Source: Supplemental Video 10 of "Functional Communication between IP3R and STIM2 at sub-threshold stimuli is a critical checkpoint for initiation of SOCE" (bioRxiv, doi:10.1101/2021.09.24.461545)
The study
The authors image STIM1 and STIM2, endoplasmic reticulum (ER) membrane proteins whose N-terminal domains lie in the ER lumen and sense calcium there, in live HEK293 cells. They ask what controls where STIM2 sits and how it behaves near the plasma membrane, with and without stimulation.

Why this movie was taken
It is part of a domain-swap test of the calcium-sensing N-terminus. Two cells are shown side by side in greyscale. Left, labelled "S2N-S1C Chimera": STIM1 whose N-terminus is replaced by that of STIM2. Right, labelled "TkS1 Control": normal STIM1. Both are expressed from the weak thymidine kinase (TK) promoter to keep levels low; the matching figure describes YFP-tagged proteins. Brightness reports tagged protein close to the coverslip, because imaging is by TIRF microscopy. No drug or agonist is added ("Basal"). One frame every 10 s, clock 00:00 to 02:00 (min:s), 13 frames. No scale bar in the frames.

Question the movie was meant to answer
In unstimulated cells, does exchanging the N-terminus of STIM1 for that of STIM2 alter the protein's distribution and its behaviour over time near the plasma membrane?

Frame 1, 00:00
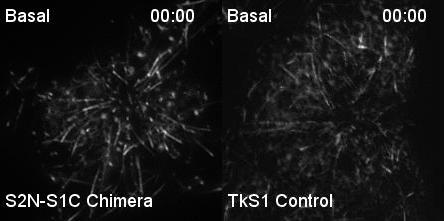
Both cells carry a calcium sensor in the ER membrane, close enough to the coverslip for TIRF to detect. Other work shows that STIM1's luminal EF-hand/SAM domain binds calcium while the store is full, keeping the protein folded and inactive. Its cytosolic part binds EB1, so STIM1 rides growing microtubule tips and can draw ER tubules along. When the store empties, the luminal domains lose calcium and associate, the cytosolic part extends, and STIM1 gathers at ER–plasma membrane junctions, where it opens Orai1 channels. STIM2's luminal domain responds to smaller falls in ER calcium, so some STIM2 already clusters at rest. The chimera joins that sensor to STIM1's cytosolic machinery, testing whether the N-terminus alone confers resting clusters.

Without agonist, the control STIM1 lies mostly in fine filaments and a faint mesh, with few bright spots, as expected of inactive protein spread through the ER and along microtubules. The chimera also occupies filaments, radiating from a dim cell centre, so its microtubule association is probably intact. It additionally forms many discrete spots between and along them. These may be junctional clusters formed by a partly activated sensor, but comet tips or tubules seen end-on could look similar; whether they stay put should help distinguish these.

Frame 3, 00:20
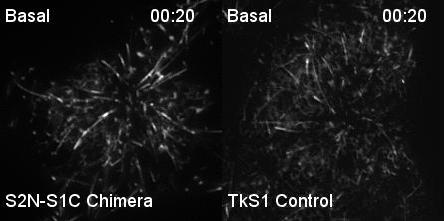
Both proteins keep redistributing along filaments without agonist, so the chimera's STIM1 cytosolic part probably still engages growing microtubules and pulls ER with them. In the chimera cell, separate segments lie in line along one radial track at 00:10, and by 00:20 they form a nearly continuous bright filament running out from the dim centre. Another thin process reaches toward the left periphery. Tubule extension or protein loading along a microtubule could produce this, as could an existing tubule dipping into the TIRF field. The control's filaments and short streaks also change between frames, too fast at 10 s sampling to follow single tips.

The chimera's spots now appear to be mixed. A few, including one above the centre and one to the lower right, stay nearly in place for 20 s, as tethered junctional clusters would. Many others fade or are replaced by streaks, so the earlier spot count probably overstated stable clusters, though a slight focus change may contribute.

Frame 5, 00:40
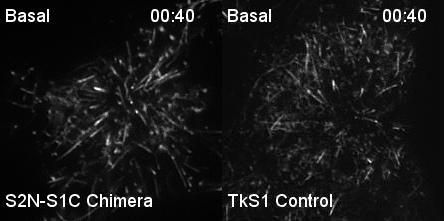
The chimera probably still rides growing microtubule tips, and this interval strengthens that reading. The outer end of the bright filament below and left of the dim centre advances outward by a similar distance in both 10 s steps, while protein along its shaft thins and breaks into segments. Such steady extension fits an ER tubule drawn along a microtubule better than a tubule merely dipping into the TIRF field. EB1-guided carriage is expected of STIM1's cytosolic part, but in cultured cells tip-driven extension is only a small share of ER movements (PMC7090928), so motor-driven sliding along an existing microtubule stays possible. The process reaching toward the left periphery, by contrast, is reduced to scattered pieces by 00:40, so it probably retracted or left the evanescent field.

The lower-right spot and the one above the centre hold their places through all this, as does another round spot in the upper-right lobe; all three were present at 00:00, as tethered ER–plasma membrane clusters would be. New compact points appear in the dim centre at 00:30 and 00:40; they are too young to tell from emerging tips. The control's short streaks keep turning over in a fine mesh, and a few brighten, with few lasting spots. The STIM2 N-terminus therefore has not blocked filament dynamics, though its effect on resting clustering still rests on few spots.

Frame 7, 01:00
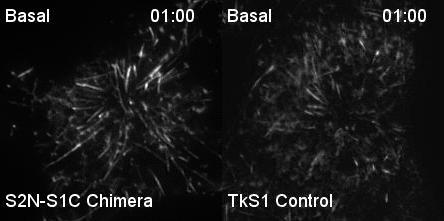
The chimera is extending ER tubules outward from the cell centre, probably by riding EB1-bearing microtubule tips. The short bright streak left of the dim centre lengthens in both 10 s steps: its outer end advances while its inner end stays nearly fixed, as expected if a growing tip draws a tubule behind it. Filaments also lengthen above the centre. The lower-left filament's outer end advances as far again by 00:50, reaching the cell margin, and then stops, so growth probably ended or stalled at the cell edge.

Most of the compact central points seen at 00:40 are gone by 00:50. Filaments then run outward from near two of them, so those were probably emerging tips rather than clusters. A third position is bright again at 01:00 after dimming, and its identity is unclear. The lower-right spot keeps its place but is fainter at 01:00. The spot above the centre and another in the upper-right lobe have now kept their places since 00:00. At 01:00 the one above the centre also bears a short filament, so it could be an anchored ER branch point as well as a resting junctional cluster.

The control also forms short filaments beside its dim centre, while its earlier bright points vanish; its softer image may partly reflect focus. Without agonist, filament behaviour now looks similar in kind in both cells, and any extra chimera clustering is limited to a small set of fixed spots.

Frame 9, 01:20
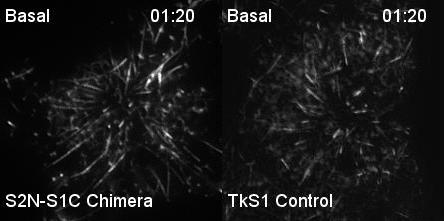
The chimera keeps drawing ER outward, probably along growing microtubules, most clearly below its dim centre. One short filament there lengthens in both 10 s steps, its outer end advancing along a slightly bent path while its inner end barely moves. Beside it, a short streak at 01:10 becomes a longer radial filament by 01:20. By contrast, the lower-left filament's outer end stays at the cell margin, where it stopped at 00:50, so its microtubule may have paused there while the tubule remained.

The chimera also has structures that persist without travel. The uncertain central point stays nearly in place for 20 s, elongating slightly, and the lower-right point holds its position. In the upper-right lobe the round spots also stay put: a thin filament now runs outward from the one above the centre, and a short filament joins another at 01:10. Tubules thus connect to these fixed sites, which could be junctional clusters or anchored ER branch points. The bright segments on the upper-right filaments also persist, and could be overlapping or branched tubules.

The control STIM1 now forms more distinct filaments and short bright streaks around its dim centre, mostly at 01:20. Its slightly sharper appearance suggests improved focus, so this need not mean more STIM1 was recruited. It does support similar tracking in both cells.

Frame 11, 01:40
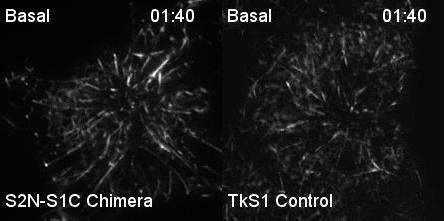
The chimera is still extending ER, probably along microtubules, and several apparent spots now prove to be connected to filaments. Right of the dim centre, a small patch at 01:20 becomes a short streak, then a longer radial filament whose inner end stays nearly fixed. A streak below the centre lengthens outward too. The lower-left filament's outer end is still at the cell margin, where it has been since 00:50, and at 01:40 it carries a bright tip while the shaft behind it fades. That tip could be protein at an EB1 comet as growth resumes, or at a new contact.

The persistent lower-right point keeps its place but elongates along a filament, weakening the case for a separate junctional cluster. The spot above the centre, which has not moved since 00:00, sprouts a sideways tubule, so it is probably an anchored ER branch point, whether or not it also touches the plasma membrane. Other round spots in the upper-right lobe keep their places. The central point dims, and by 01:40 two points lie there.

The control STIM1 likewise forms longer filaments, including some that meet near the lower right edge. Both proteins look mainly tubule-bound at rest; the chimera's fixed spots are a small minority of its signal, so any extra clustering from the STIM2 N-terminus is limited.

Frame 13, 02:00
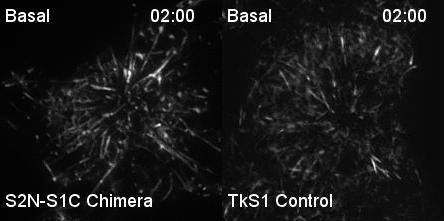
The chimera still extends ER tubules, probably by following growing microtubule tips, but some of its protein also sits in fixed peripheral spots. A short patch left of the dim centre becomes a long radial filament over two steps, its inner end nearly fixed. In the upper-right lobe, another filament extends outward and by 02:00 nearly reaches a round spot. From the lower-left filament's tip a short filament now runs along the cell margin, and by 02:00 it meets a round spot that has kept its place there since 00:00, while the old shaft has largely gone. This is consistent with a microtubule bending at the edge and bringing its ER tubule to an existing anchored site.

The round spots of the upper-right lobe still hold position while filaments change around them. Two have been in place for the full 2 min and a third since 00:40, as tethered ER–plasma membrane clusters would, though tubule ends or branch points remain possible because filaments have joined some of them.

The control STIM1 forms new short streaks near its upper edge and keeps its lower-right filament junction. It also has a few sites that persist, but fewer and mostly less distinct than in the chimera. The STIM2 N-terminus thus leaves the filament dynamics intact and may add limited resting clustering, but one softly focused control cell cannot settle this.

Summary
Both proteins sit in ER membrane near the coverslip. From other work, STIM1's cytosolic part binds EB1 at growing microtubule tips and can draw ER tubules along (PMC7090928). When ER calcium falls, the luminal sensors associate and STIM gathers at ER–plasma membrane junctions; STIM2's weaker calcium binding leaves it partly clustered there at rest (PMC11506743).

Here both sensors lay mainly in filaments that kept remodelling without agonist, and total signal near the coverslip changed little in either cell. At 00:00 the chimera had radial filaments plus many discrete spots, while the control had filaments, a faint mesh and few spots. Chimera filaments extended outward throughout, with inner ends nearly fixed, as expected of tubules drawn along by microtubules. The clearest, at lower left, advanced steadily from 00:20 to 00:50, then stopped at the cell margin. Many early spots faded or became streaks. A small set did not move: two round spots in the upper-right lobe and one at the lower-left margin held position for the full 2 min, and filaments grew from or joined some of them. The control's streaks and filaments turned over throughout, with fewer and mostly less distinct lasting spots.

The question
The movie answers this partly. The STIM2 N-terminus does not turn STIM1 into a fixed, clustered protein: the chimera keeps filament-bound, dynamic behaviour much like the control. Of all bright peaks, about 20% are still in place after 60 s in either cell. In the study's companion movie, normal STIM2 from the same promoter sits in round spots without such filaments, and about 60% stay in place for 60 s. The N-terminus may still add a little resting clustering. Among compact spots, about a third last 60 s in the chimera and a quarter in the control, a small difference that the control's softer focus could produce. One cell per construct, unmeasured expression and 10 s sampling prevent a firm conclusion, and no plasma membrane or microtubule marker identifies the spots or the filaments' tracks.

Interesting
1. The chimera's round spots in the upper-right lobe stay in place for 2 min while filaments change, and one sprouts a filament outward at 01:00 and another sideways by 01:30. They could be resting ER–plasma membrane junctions that tubules plug into, or anchored ER branch points. Persistence is fairly certain, identity is not. Image them with a general ER marker, labelled tubulin and a junction marker such as MAPPER.

2. The chimera's lower-left filament waits at the cell margin from 00:50, shows a bright tip at 01:40, and is followed by a filament along the edge that meets a long-lasting spot by 02:00. A microtubule may bend there and deliver its ER tubule to an existing contact. Confidence is moderate for the turn, low for the cause. Image EB1 and MAPPER at 1 s intervals.

3. Chimera shafts often thin or break up while their tips advance or persist. Protein may concentrate at tips, or shafts may leave the TIRF field. Confidence is low. A luminal ER marker with alternating TIRF and widefield imaging would separate these, and an EB1-binding mutant would test tip loading against motor-driven sliding.

